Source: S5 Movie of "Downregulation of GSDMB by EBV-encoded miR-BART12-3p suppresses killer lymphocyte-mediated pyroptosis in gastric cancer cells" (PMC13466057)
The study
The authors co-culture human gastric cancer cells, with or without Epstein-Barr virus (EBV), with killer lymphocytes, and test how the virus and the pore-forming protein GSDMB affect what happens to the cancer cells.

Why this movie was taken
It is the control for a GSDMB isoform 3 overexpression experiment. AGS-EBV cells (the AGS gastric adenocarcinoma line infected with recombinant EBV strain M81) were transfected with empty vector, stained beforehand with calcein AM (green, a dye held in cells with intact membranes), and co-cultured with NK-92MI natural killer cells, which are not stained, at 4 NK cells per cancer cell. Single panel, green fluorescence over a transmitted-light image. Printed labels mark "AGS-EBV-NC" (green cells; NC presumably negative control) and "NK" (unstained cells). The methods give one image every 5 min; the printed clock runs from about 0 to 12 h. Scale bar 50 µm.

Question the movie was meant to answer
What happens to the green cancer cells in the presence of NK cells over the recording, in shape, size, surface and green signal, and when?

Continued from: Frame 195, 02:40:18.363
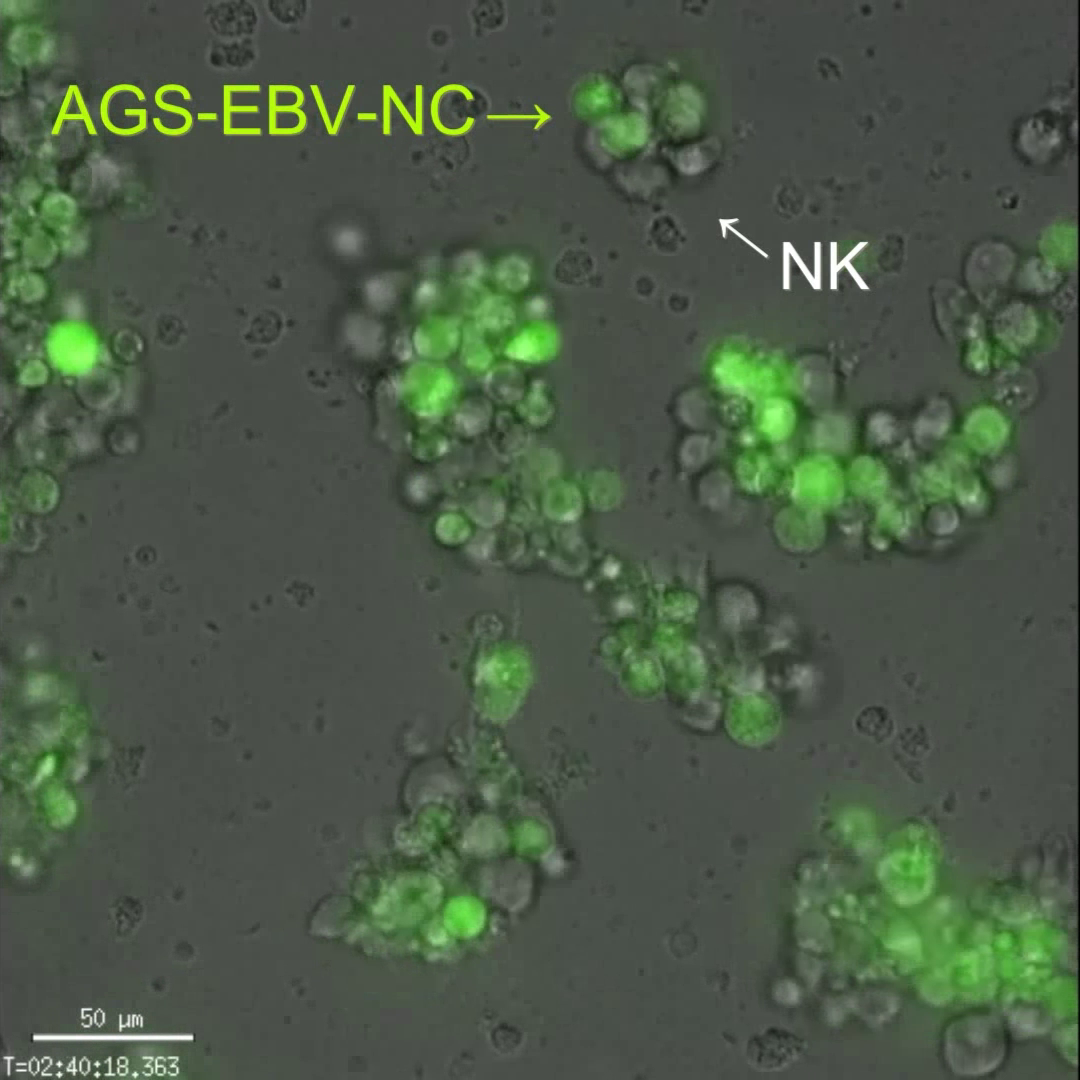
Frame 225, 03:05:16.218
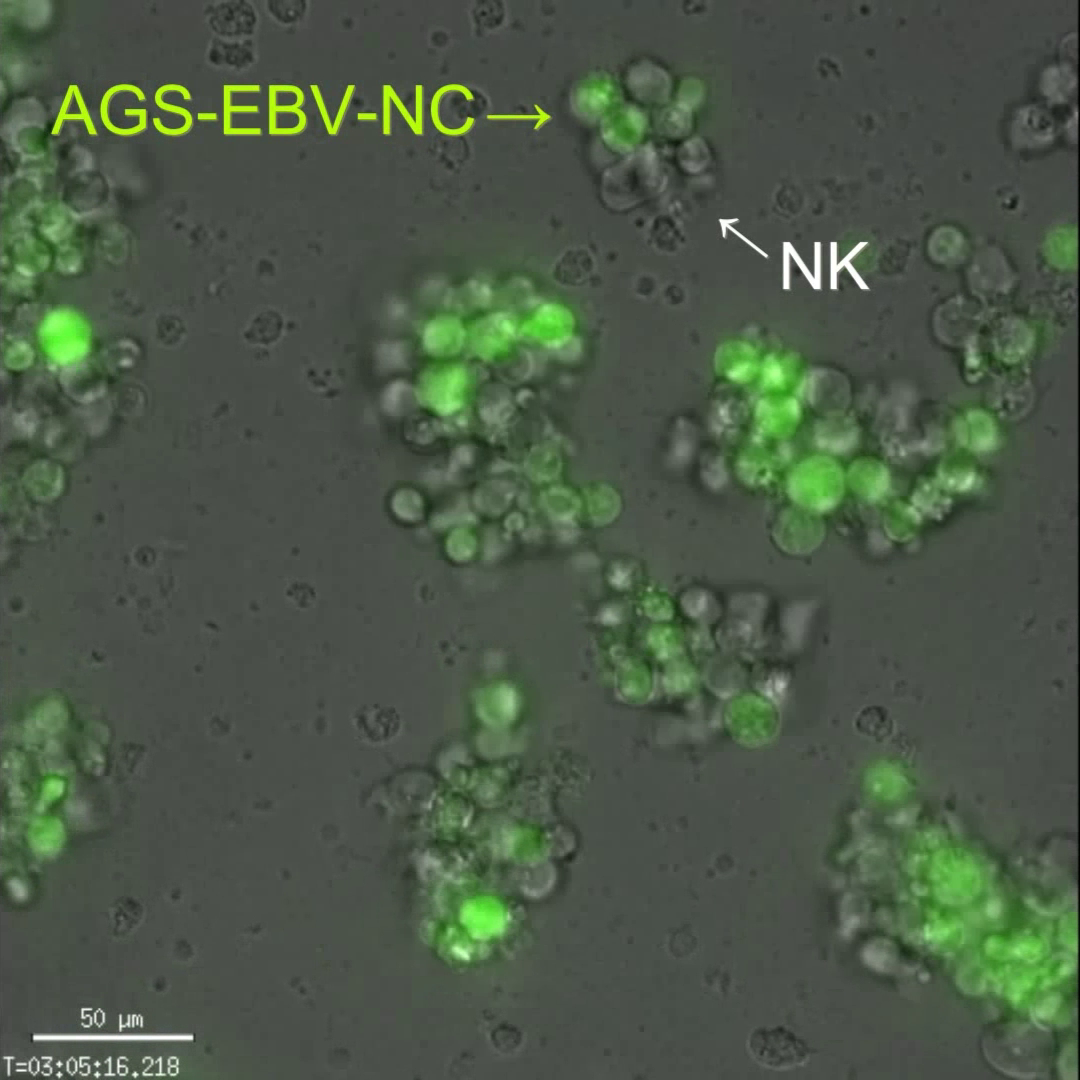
NK attack continues mainly as local compaction and slow loss of weakened targets, not a burst of lysis. The lower central group draws in from its outspread left tip into a narrow column. Its dim, already broken bodies lose more calcein while one bright survivor stays round, fitting leakage from late apoptotic fragments, though overlying killers may hide some. By 185 minutes, the strand of small bodies joining the upper chain to the arch has parted, probably because NK traction and retracting clusters pull on failing contacts. At 165 minutes, an NK cell beside the right-hand network briefly extends thin processes toward the upper chain, consistent with searching.

The labelled cell above the lower group turns lobed at 165 minutes, then looks compact again by 170. Reversible blebbing or rotation could explain this. The fading round cell at the upper chain's lower end is clearly labelled again, so its dimming was probably focus, not leakage. Several large right-hand cells still resist, without clear ballooning.

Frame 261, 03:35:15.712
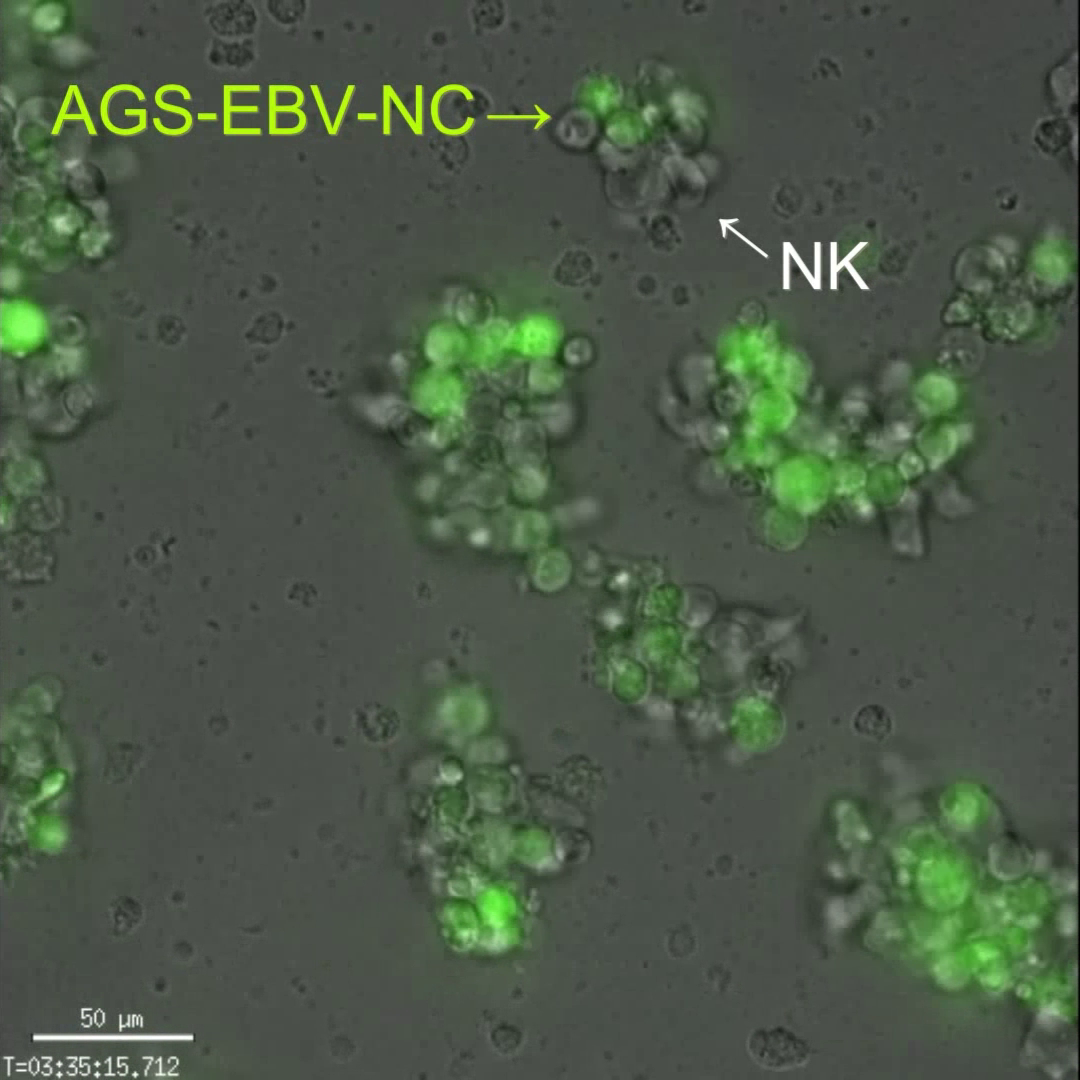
NK attack continues as slow, local damage, while traction keeps rearranging the groups. The large labelled cell at the lower edge of the arch remnant is the one that blebbed in the first hour and then rounded up. It stays a smooth-edged sphere about 16 µm across, with a finely mottled dye that changes little over this half hour. Its membrane is therefore still closed more than two hours after blebbing, with NK cells beside it; organelles or vesicles that exclude or concentrate calcein probably cause the mottling. Repair after a sublethal hit or a stalled death programme could both explain this persistence.

The bright survivor in the lower central column turns from round to uneven and lobed by 215 minutes, so it too may be entering apoptosis, though overlap is possible.

The upper chain narrows and its lowest labelled cell swings down to the arch remnant, nearly closing the gap that opened earlier; that parting was therefore not a lasting separation. Elongated NK cells along both margins probably supply the traction. The largest right-hand cell remains round and bright, and the brightest left-hand cell is displaced but still labelled, so both retain intact membranes after three and a half hours.

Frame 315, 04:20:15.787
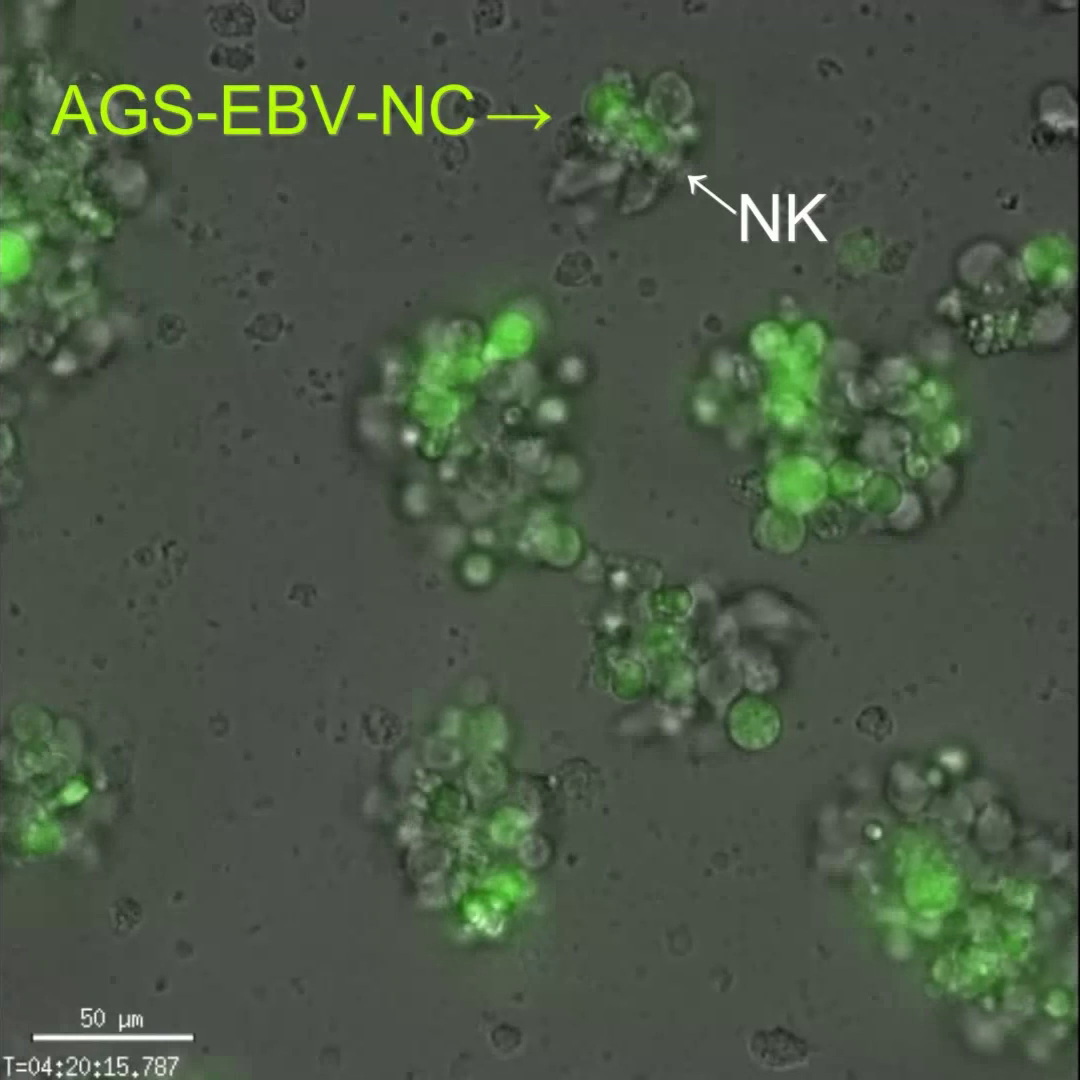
NK attack continues to wear the cancer cells down target by target, with the clearest loss in the large cluster at the lower right. The round labelled cell at its upper edge is smooth and sharply labelled at 225 minutes, has lost about two-thirds of its dye by 230 and is unlabelled by 235. It neither blebs nor visibly enlarges first, so this looks like sudden membrane failure, from perforin or GSDMB pores, unlike the usual break-up; some displacement by the NK cells around it is possible. Elsewhere in the cluster, cells along its lower side that were round at 215 minutes are granular or globular by 260, with dye held in small bodies as in apoptotic fragmentation, while its largest cell remains labelled.

The labelled pair near the top also turns ragged beneath elongated killers, as does the bright end of the lower central column.

The bright knot on the right-hand network's left arm now shows larger, smoother lobes, two of them round and roughly 10 µm across. They could be swelling blebs or cells coming into view, so my earlier reading of apoptosis there is less secure.

The mottled cell below the arch remnant stays round and labelled, with no change in size. The network's largest cell also resists.

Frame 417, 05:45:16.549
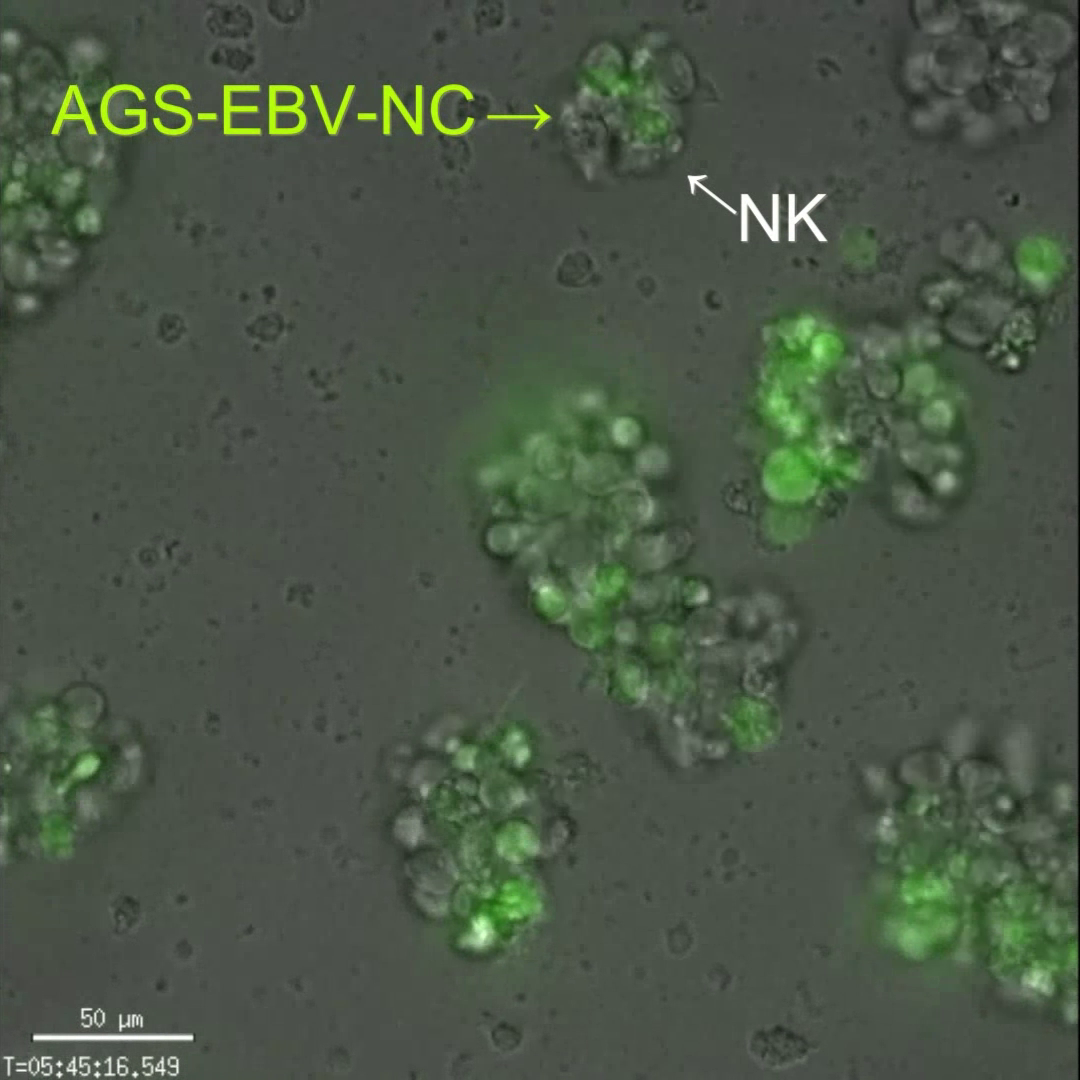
NK traction and cell adhesion now fuse separate groups. Labelled cells at the lower end of the upper chain reach the arch remnant by about 285 minutes, and by 345 both form one aggregate studded with unlabelled killers. Packing this tight probably brings killers against more targets, though it also hides individual deaths. The chain's bright upper cells fade to a diffuse haze after about 315 minutes. Leakage through perforin or GSDMB pores is possible, but the clump has also thickened and those cells are out of focus.

The round, mottled cell below the arch remnant comes through this without lasting change: it stays about 16 µm across, and its outline looks a little rough at 345 minutes only as the aggregate drags it. Its calcein declines slowly, with no step that would mark a rupture, so it is still resisting or dying very slowly.

The bright left-hand cell is carried out of view by about 300 minutes as its group draws away to the left. It is bright until it goes, so its departure is not evidence of killing. The right-hand network's largest cell still holds its dye after nearly six hours, so resistance remains very uneven.

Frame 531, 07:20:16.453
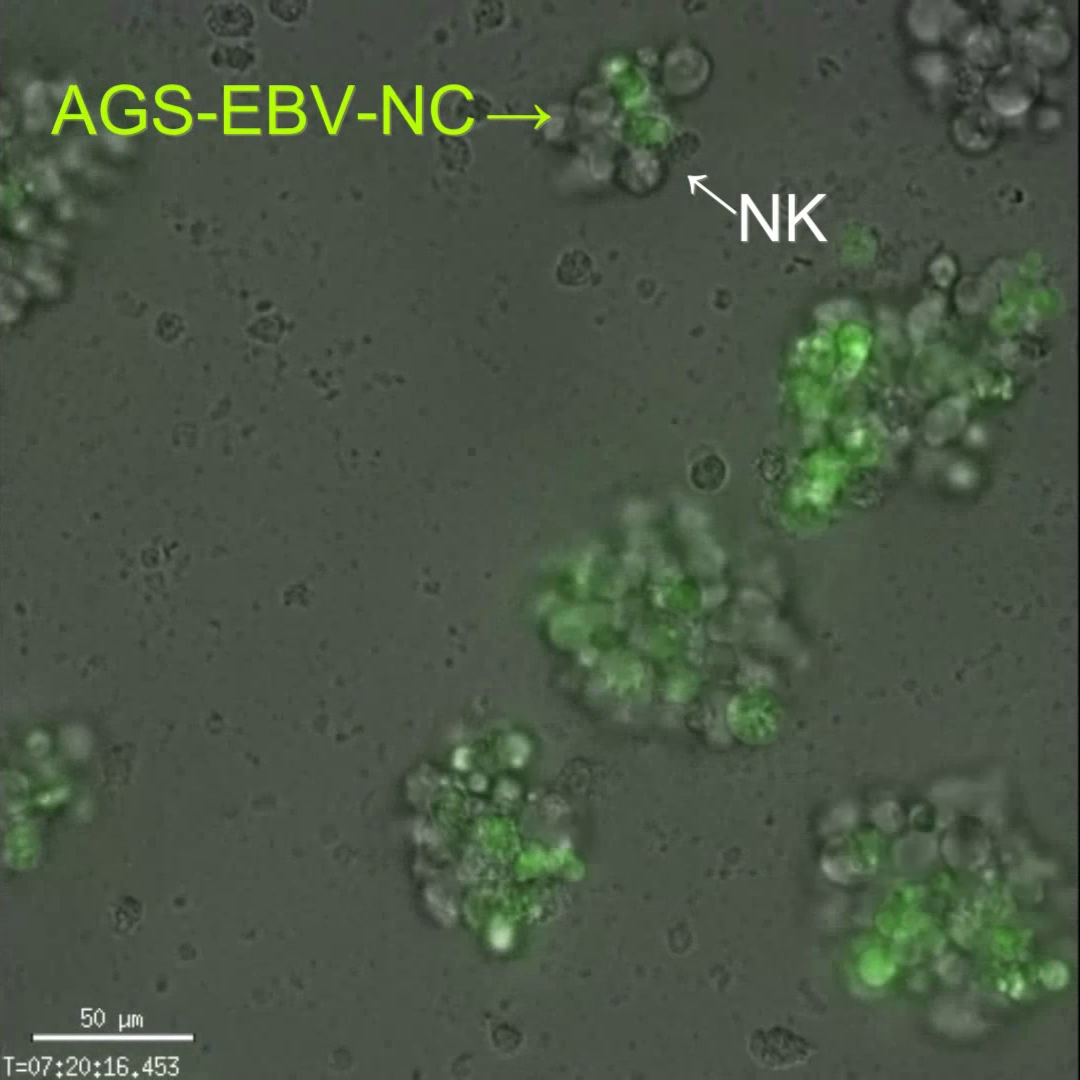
NK attack has finally reached the right-hand network's largest cell, which had held out for six hours. It narrows from about 19 µm at 360 minutes to 14–15 µm by 395 while its outline stays smooth and its dye bright; by 405 it is divided, one part lying over the pale round cell beneath it, and by 440 it is a lumpy, still-labelled mass. Shrinkage before division, with calcein kept, is the apoptotic pattern and the opposite of lytic swelling, although killers or neighbours packed against it could also squeeze it. The lone bright cell at the upper right similarly gives way to dim lobes by 440 minutes, as its NK-rich group is drawn into the network.

The fused upper chain and arch round up from an elongated aggregate into a compact spheroid by about 390 minutes, probably through NK traction and adhesion. This again hides individual deaths.

The cell at the spheroid's lower edge is smooth and round by 375 minutes, mottled and labelled. It begins to broaden slightly, from about 16 to 17 µm by 440 minutes, a possible first sign of swelling.

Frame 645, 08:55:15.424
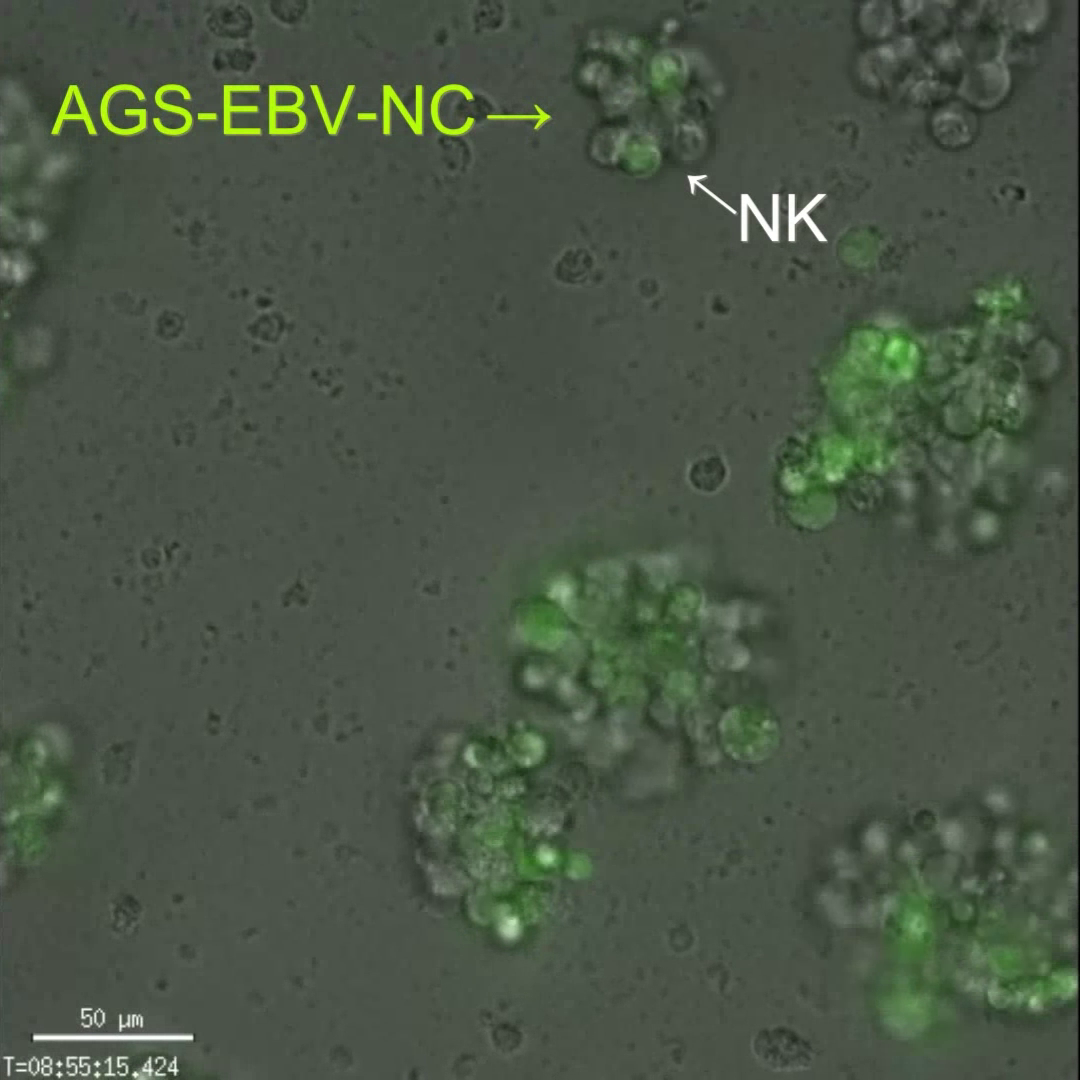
NK attack has slowed to a smouldering phase: killers and targets stay packed together, calcein fades unevenly, and no new wave of blebbing is clear. The main change is slow swelling of one damaged cell. The mottled cell at the spheroid's edge widens steadily from about 17 to 19 µm, a gain of roughly 40% in volume if it is spherical, while its dye pales around bright puncta. Much of that paling is dilution, since its summed signal hardly falls. Water entry through a membrane too tight for calcein to escape quickly would fit: a few small or repeatedly sealed pores, from perforin or GSDMB, or failing ion pumps in a late-stage dying cell. It does not burst.

Other pale cells do not share this. The faint lone cell above the right-hand network keeps its size and dye. The pale, smooth body about 16 µm across at that network's lower tip is the neighbour that lay beneath its largest cell, seen again at its earlier size as the mass above it moves off.

In the lower-right cluster, the bright marginal cell blurs and dims, so leakage there is uncertain. Unlabelled killers at the spheroid's lower side approach the lower central column, almost closing the gap. The upper-right clump, with no visible labelled target, stays compact as it moves, supporting NK-to-NK adhesion as one source of clustering.

